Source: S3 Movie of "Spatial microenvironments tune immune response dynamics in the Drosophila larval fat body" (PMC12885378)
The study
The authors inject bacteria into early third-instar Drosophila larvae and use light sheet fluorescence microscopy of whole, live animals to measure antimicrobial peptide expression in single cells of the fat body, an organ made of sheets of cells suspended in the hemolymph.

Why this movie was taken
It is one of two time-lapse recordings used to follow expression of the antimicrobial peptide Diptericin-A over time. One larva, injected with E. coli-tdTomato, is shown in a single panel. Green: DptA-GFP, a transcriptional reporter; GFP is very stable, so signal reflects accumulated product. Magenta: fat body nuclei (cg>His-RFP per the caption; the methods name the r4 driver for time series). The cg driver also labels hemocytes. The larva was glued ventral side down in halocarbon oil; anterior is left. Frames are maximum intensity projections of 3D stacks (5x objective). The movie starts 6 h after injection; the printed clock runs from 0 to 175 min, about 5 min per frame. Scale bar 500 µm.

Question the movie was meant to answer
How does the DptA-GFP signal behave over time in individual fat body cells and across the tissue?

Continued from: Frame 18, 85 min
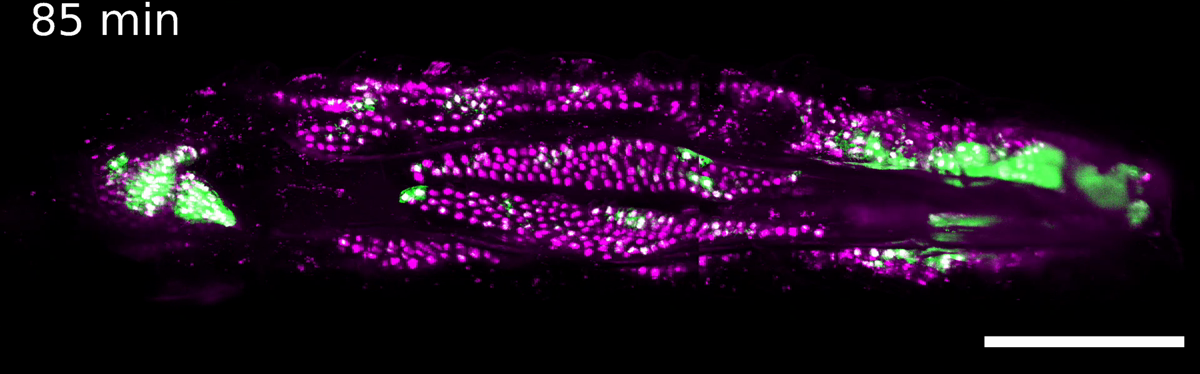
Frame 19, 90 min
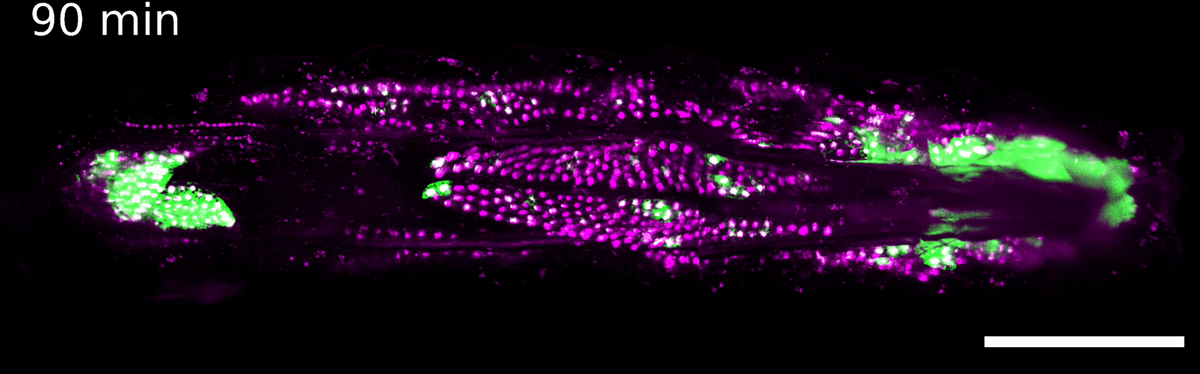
The anterior lobe now shows how complete its local response is: nearly every nucleus in its two arms is strongly labelled, set in almost continuous DptA-GFP-filled cytoplasm. The trailing arm has spread, and its nuclei are separate and mostly round, so crowding alone cannot explain this dense signal. Five minutes is still too short for the whole gain, so a better view probably adds to GFP accumulated over the preceding hours. The small group ahead also looks fuller, but weakly labelled nuclei still separate it from the main mass.

At the tail, the positive tissue that had dimmed has come back into clear view and bridges the gap behind the brighter lateral sheet, forming a nearly continuous band. The body's rear end has scarcely moved, and if anything sits slightly farther back, so this tissue probably rose or turned toward the imaged surface rather than being carried forward by a new contraction. Its return supports a persistent posterior group of responders rather than new recruitment.

The dorsal ribbons keep their same scattered responders, about a third of nuclei, among dark neighbours. The beaded lines of small nuclei beside the anterior lobe are probably a few nuclei recorded repeatedly during movement, not newly arrived cells.

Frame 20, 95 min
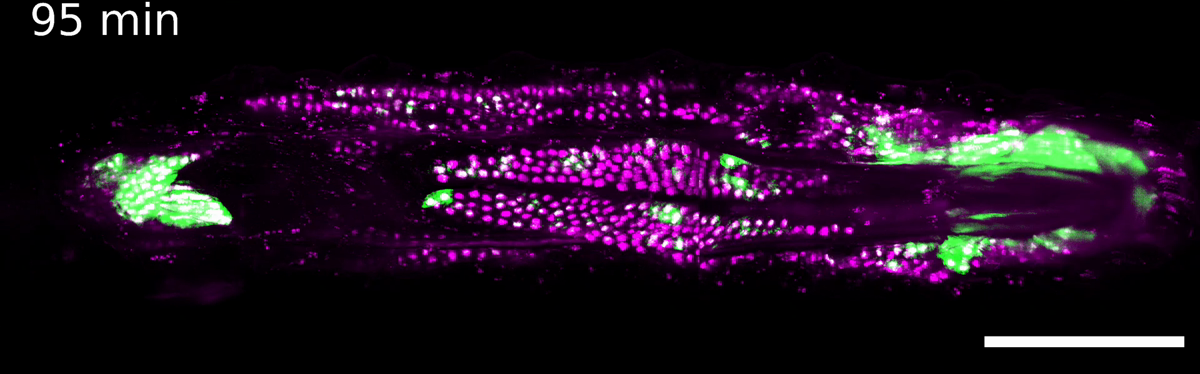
The larva's tail has lengthened and its posterior fat body has slid backward, so the near-continuous DptA-GFP band is being stretched and turned rather than recruiting cells. The tissue curving across the tail has thinned, leaving only a faint patch at its inner end, and nuclei in the brighter lateral sheet are drawn into streaks by movement. As before, GFP this stable has left the view, not been lost.

Along the opposite sheet's rear strand, several GFP-filled cells now stand out where only a few dim ones showed. They lie obliquely, so the strand has probably twisted into view; it was already responding, and both sheets' posterior ends therefore carry strong responders.

The midline streaks have sharpened but still lack nuclei, and similar bands now line the brighter sheet's inner edge, which favours reflection over deeper fat body.

In the dorsal ribbons, the second ribbon's rear responder shows broader cytoplasmic GFP, through accumulation or a flatter view, while most neighbours stay dark. The anterior lateral sheet's clusters have mostly turned away again.

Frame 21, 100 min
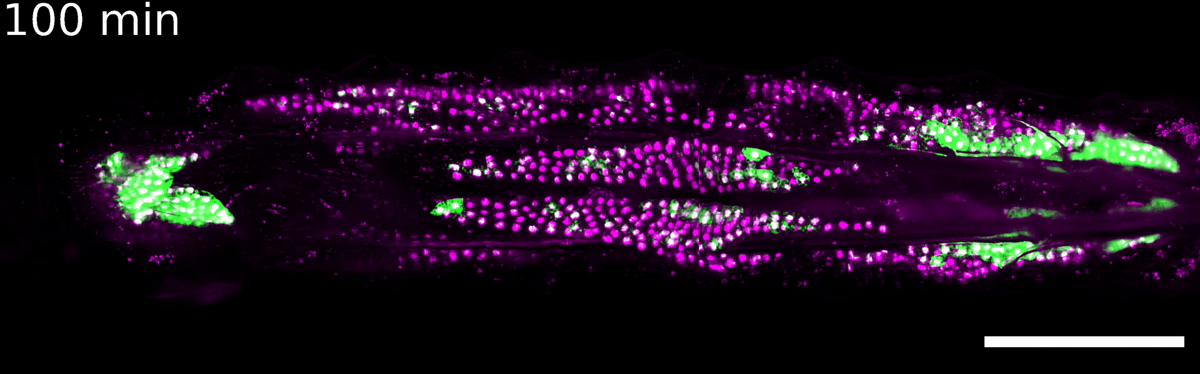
The larva has lengthened and settled, and its posterior fat body now shows graded DptA output cell by cell. In the brighter lateral sheet, the band has separated again into strongly loaded groups, with distinct labelled nuclei in GFP-filled cytoplasm. Weaker positive cells bridge the front two, so some cells between groups have responded, only less. Farther out, pale nuclei with a thin GFP mesh, probably cytoplasm around lipid droplets, sit among dark ones. Some may be recent responders, but motion blurred this area five minutes ago.

The opposite sheet's compact cluster has been drawn into an inner-margin row of many positive cells; stretching explains this better than recruitment. The dark curved lines crossing both sheets are probably tracheal branches.

One midline patch now looks mottled, like fat body cytoplasm, so deeper tissue deserves more weight than my last note gave it, although a reflection could copy that texture.

In the dorsal ribbons, the first ribbon's mid-body group now forms a longer row of GFP-meshed cells, consistent with slow accumulation plus a sharper view. With both ribbons sharp, roughly two nuclei in five are clearly positive and others carry a trace, so this is no longer a response of a few rare cells, although dark nuclei still lie directly beside strong ones.

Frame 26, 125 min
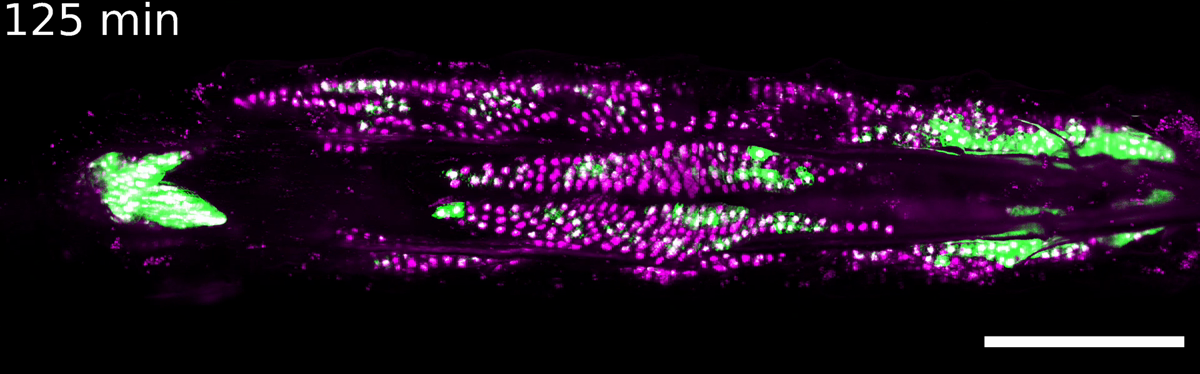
The larva lay nearly still for 20 minutes, giving the cleanest test so far: the dorsal ribbons' cells kept accumulating DptA-GFP, and more of them became detectable. Among matched nuclei, mean reporter signal rose by about a fifth between 100 and 120 min, and clearly positive nuclei increased from roughly 42% to 50%. Most of these new positives had already carried a trace; only a few fully dark nuclei crossed over. In the second ribbon's forward group, the cytoplasmic mesh also filled in. With position almost constant, this gain probably reflects continued reporter synthesis or maturation of GFP already made. Many immediate neighbours remained dark and no activation front crossed either ribbon, although positives lie next to one another more often than chance, in loose patches. Output therefore differs between cells but may also have a local component.

In the last five minutes the larva moved again. Both anterior lateral sheets came further into view, revealing many pale nuclei, including some on the side that had looked almost silent. These cells had probably responded earlier but were hidden. The anterior lobe folded into a more compact form, and its streaked nuclei mean its brighter look is not new expression. The posterior responders hardly changed.

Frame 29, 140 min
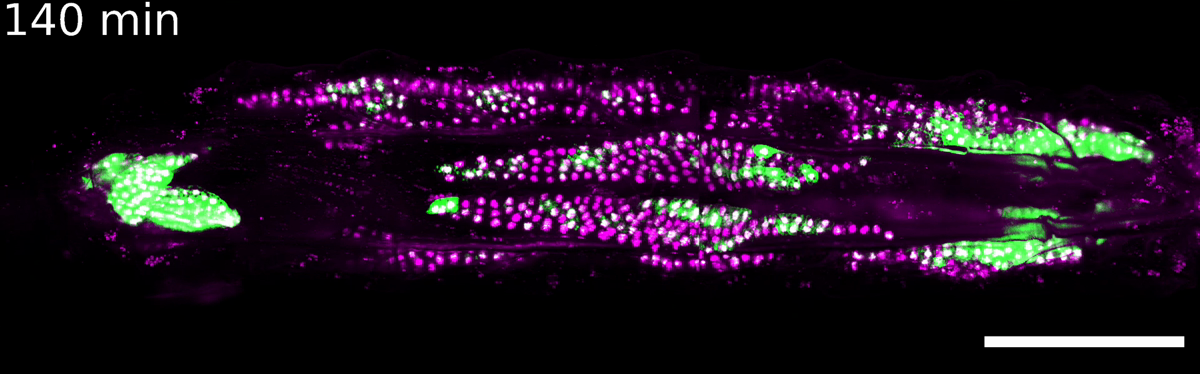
The larva's tail shortened partway through this interval, carrying the posterior responders forward without changing which cells express DptA. The opposite sheet's GFP-filled rear strand went out of view within five minutes and only a scrap has returned, so it probably turned or sank rather than losing its stable reporter. In the brighter sheet, the small cluster of positive cells between the rear groups was pressed against the rearmost group, closing the gap by folding.

The midline bands widened and brightened in the same step, too quickly for new GFP. They are mottled but still lack clear His-RFP nuclei, leaving reflection or deeper fat body possible.

With the anterior lobe's trailing arm now sharp, strongly labelled nuclei lie throughout GFP-filled cytoplasm, confirming that its brightness at the last note hid a genuinely dense response. The dorsal ribbons also gained: nuclei that can be matched across the 15 minutes carry about a tenth more reporter on average, and somewhat more than half of ribbon nuclei are now clearly positive. Posture differs between the two times, so part of this may be view, but the direction continues the gain of the still period. RFP-labelled specks clustered near the tail, probably hemocytes, show no evident DptA-GFP.

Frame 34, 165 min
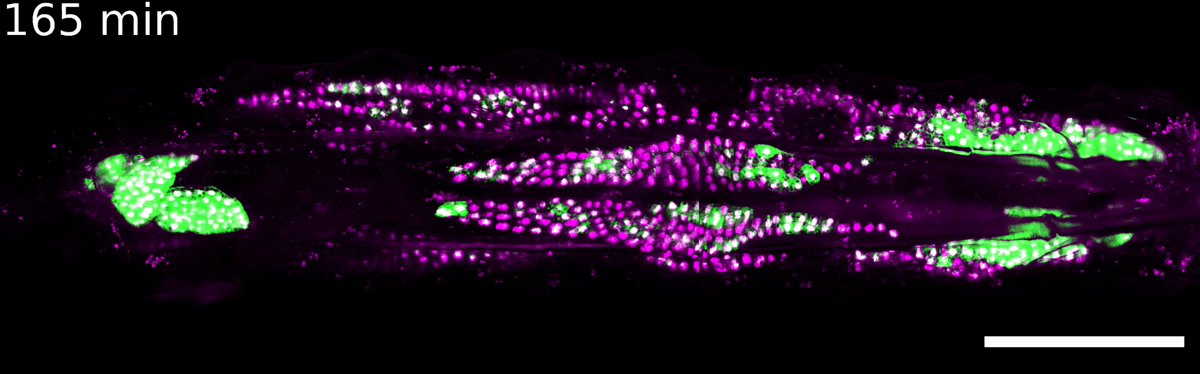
DptA-GFP accumulation in the dorsal ribbons is levelling off, with no clear recruitment of new cells. The larva shifts between two postures, and at 160 min it briefly returned almost to its 140 min posture, so matched cells can be compared. Ribbon nuclei then carried only about 7% more reporter than 20 minutes before, and the number clearly positive was practically unchanged; 145 and 165 min show no net difference. In the second ribbon, the forward group's cytoplasmic mesh was slightly fuller, and one small patch in the first ribbon was a little stronger, while many adjacent nuclei stayed dark. The slowing appears in nuclei that do not saturate the display, so it is not only a display limit. Because GFP is stable, it probably means that less new reporter is being added, not that the response has been lost.

The opposite posterior sheet's rear strand returned by 145 min, faded from view at 160 min and is visible again now, in step with posture. This supports turning or sinking, not loss of stable GFP.

The anterior lobe's trailing arm has become more compact, its crowded labelled nuclei still standing in GFP-filled cytoplasm. Strong regional differences in output therefore persist almost nine hours after injection.

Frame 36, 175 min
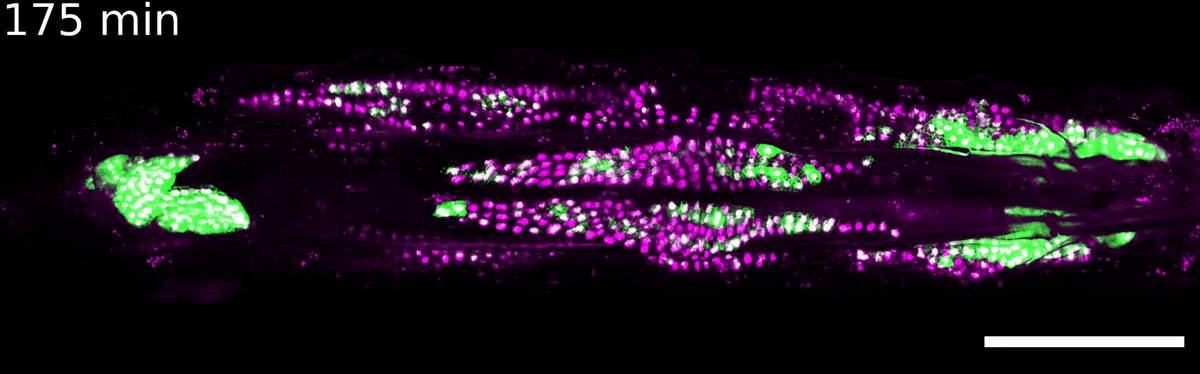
The fat body cells that express DptA hold their pattern over these ten minutes, with no visible recruitment and no gain beyond a few percent, which movement could explain. The larva lies almost still, so the same cells can be matched: the ribbon tip pair, the meshed groups in both dorsal ribbons and the posterior inner-margin groups keep their GFP, while many adjacent nuclei remain dark. This extends the plateau but does not show that transcription has stopped, because ten minutes is short for stable GFP and the brightest cells saturate the display. The anterior lobe's trailing arm shifted slightly and its nuclei streaked at the end, so its small gain is probably movement.

Tiny RFP-labelled specks between the posterior sheets change position while the fat body stays put, as expected of hemocytes drifting in hemolymph.

Over nearly three hours, clearly positive ribbon nuclei rose from about 2% to nearly 60%, appearing along the whole ribbon rather than as a wave, while the anterior lobe and posterior inner margins filled earlier and more densely. Positive ribbon nuclei sit beside one another somewhat more often than chance. The pattern therefore combines regional, local and cell-to-cell differences in accumulated DptA-GFP, whose cause is not visible here.

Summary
The fat body secretes antimicrobial peptides into the hemolymph. From other work, DAP-type peptidoglycan activates Imd signalling through PGRP-LC and PGRP-LE (PMC2483946), and Relish then switches on DptA. At 0 min, six hours after injection, DptA-GFP marked part of the anterior lobe, a few cells along the inner margins of the posterior lateral sheets, and about 2% of dorsal ribbon nuclei. Clearly positive ribbon nuclei reached about 18% at 60 min, a third at 90 min and more than half by 140 min, then levelled off near 57%. By 90–95 min, nearly all visible anterior lobe cells were strongly labelled, as were large posterior groups. Anterior lateral sheets held scattered responders whose visibility changed as the larva rolled.

Movement folded, exposed and blurred the tissue, so single five-minute jumps are unreliable. Comparisons in matching postures (20 and 30 min for the posterior sheet; 100 and 120 min for the ribbons) show real accumulation. Brief dimming tracked posture, so it was not evidence of GFP loss.

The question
Largely answered for the reporter. Across the tissue, DptA-GFP rises gradually and unevenly: the anterior lobe and posterior inner margins fill first and densely, the ribbons later and in scattered patches, and the ribbon gain slows after about 140–150 min. Individual cells go from faint to bright over tens of minutes and stay positive; one second-ribbon cell doubled its nuclear signal in the first 15 min. In the stillest interval, 100–120 min, matched ribbon nuclei gained about a fifth and more crossed detection. Over 150–175 min they gained only about 3%. Cells reach detection at different times, and positives increased along the whole ribbon together, with no travelling front. A second larva in the companion time-lapse shows the same regional order and a plateau.

The movie does not give exact onset times, synthesis rates or shut-off: GFP is stable, bright areas saturate, and movement changes the view.

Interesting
1. The anterior lobe and the posterior sheets' inner margins respond earlier and more strongly than the ribbons. The companion larva repeats this, and another larva at 24 h still has a dense anterior lobe and tail with sparser ribbons. The cause is unknown. Positional sensitivity is one possibility. Another is local exposure set by circulation, since the heart carries bacteria toward the head and they return outside it. Compare larvae without a heartbeat, vary the injection site, inject purified peptidoglycan, and map PGRP-LC and Relish activity.

2. Ribbon cells differ sharply from their neighbours, yet positive nuclei sit beside one another more often than chance (about 70% of near neighbours, against 58% expected at 175 min). Cells may differ in activation threshold, ploidy or Relish dynamics, with a local influence added; light spreading from bright neighbours could account for part of the clustering. I am confident of the differences, less so that they are intrinsic. Image live Relish with a destabilised DptA reporter, and re-challenge the same larva to see whether the same cells respond.

3. Small RFP-labelled specks, probably hemocytes, showed no evident DptA-GFP. Circulating cells may not express DptA strongly, but their identity is uncertain, bacteria could contribute, and weak signal would be missed. Use a hemocyte-specific marker and higher magnification.

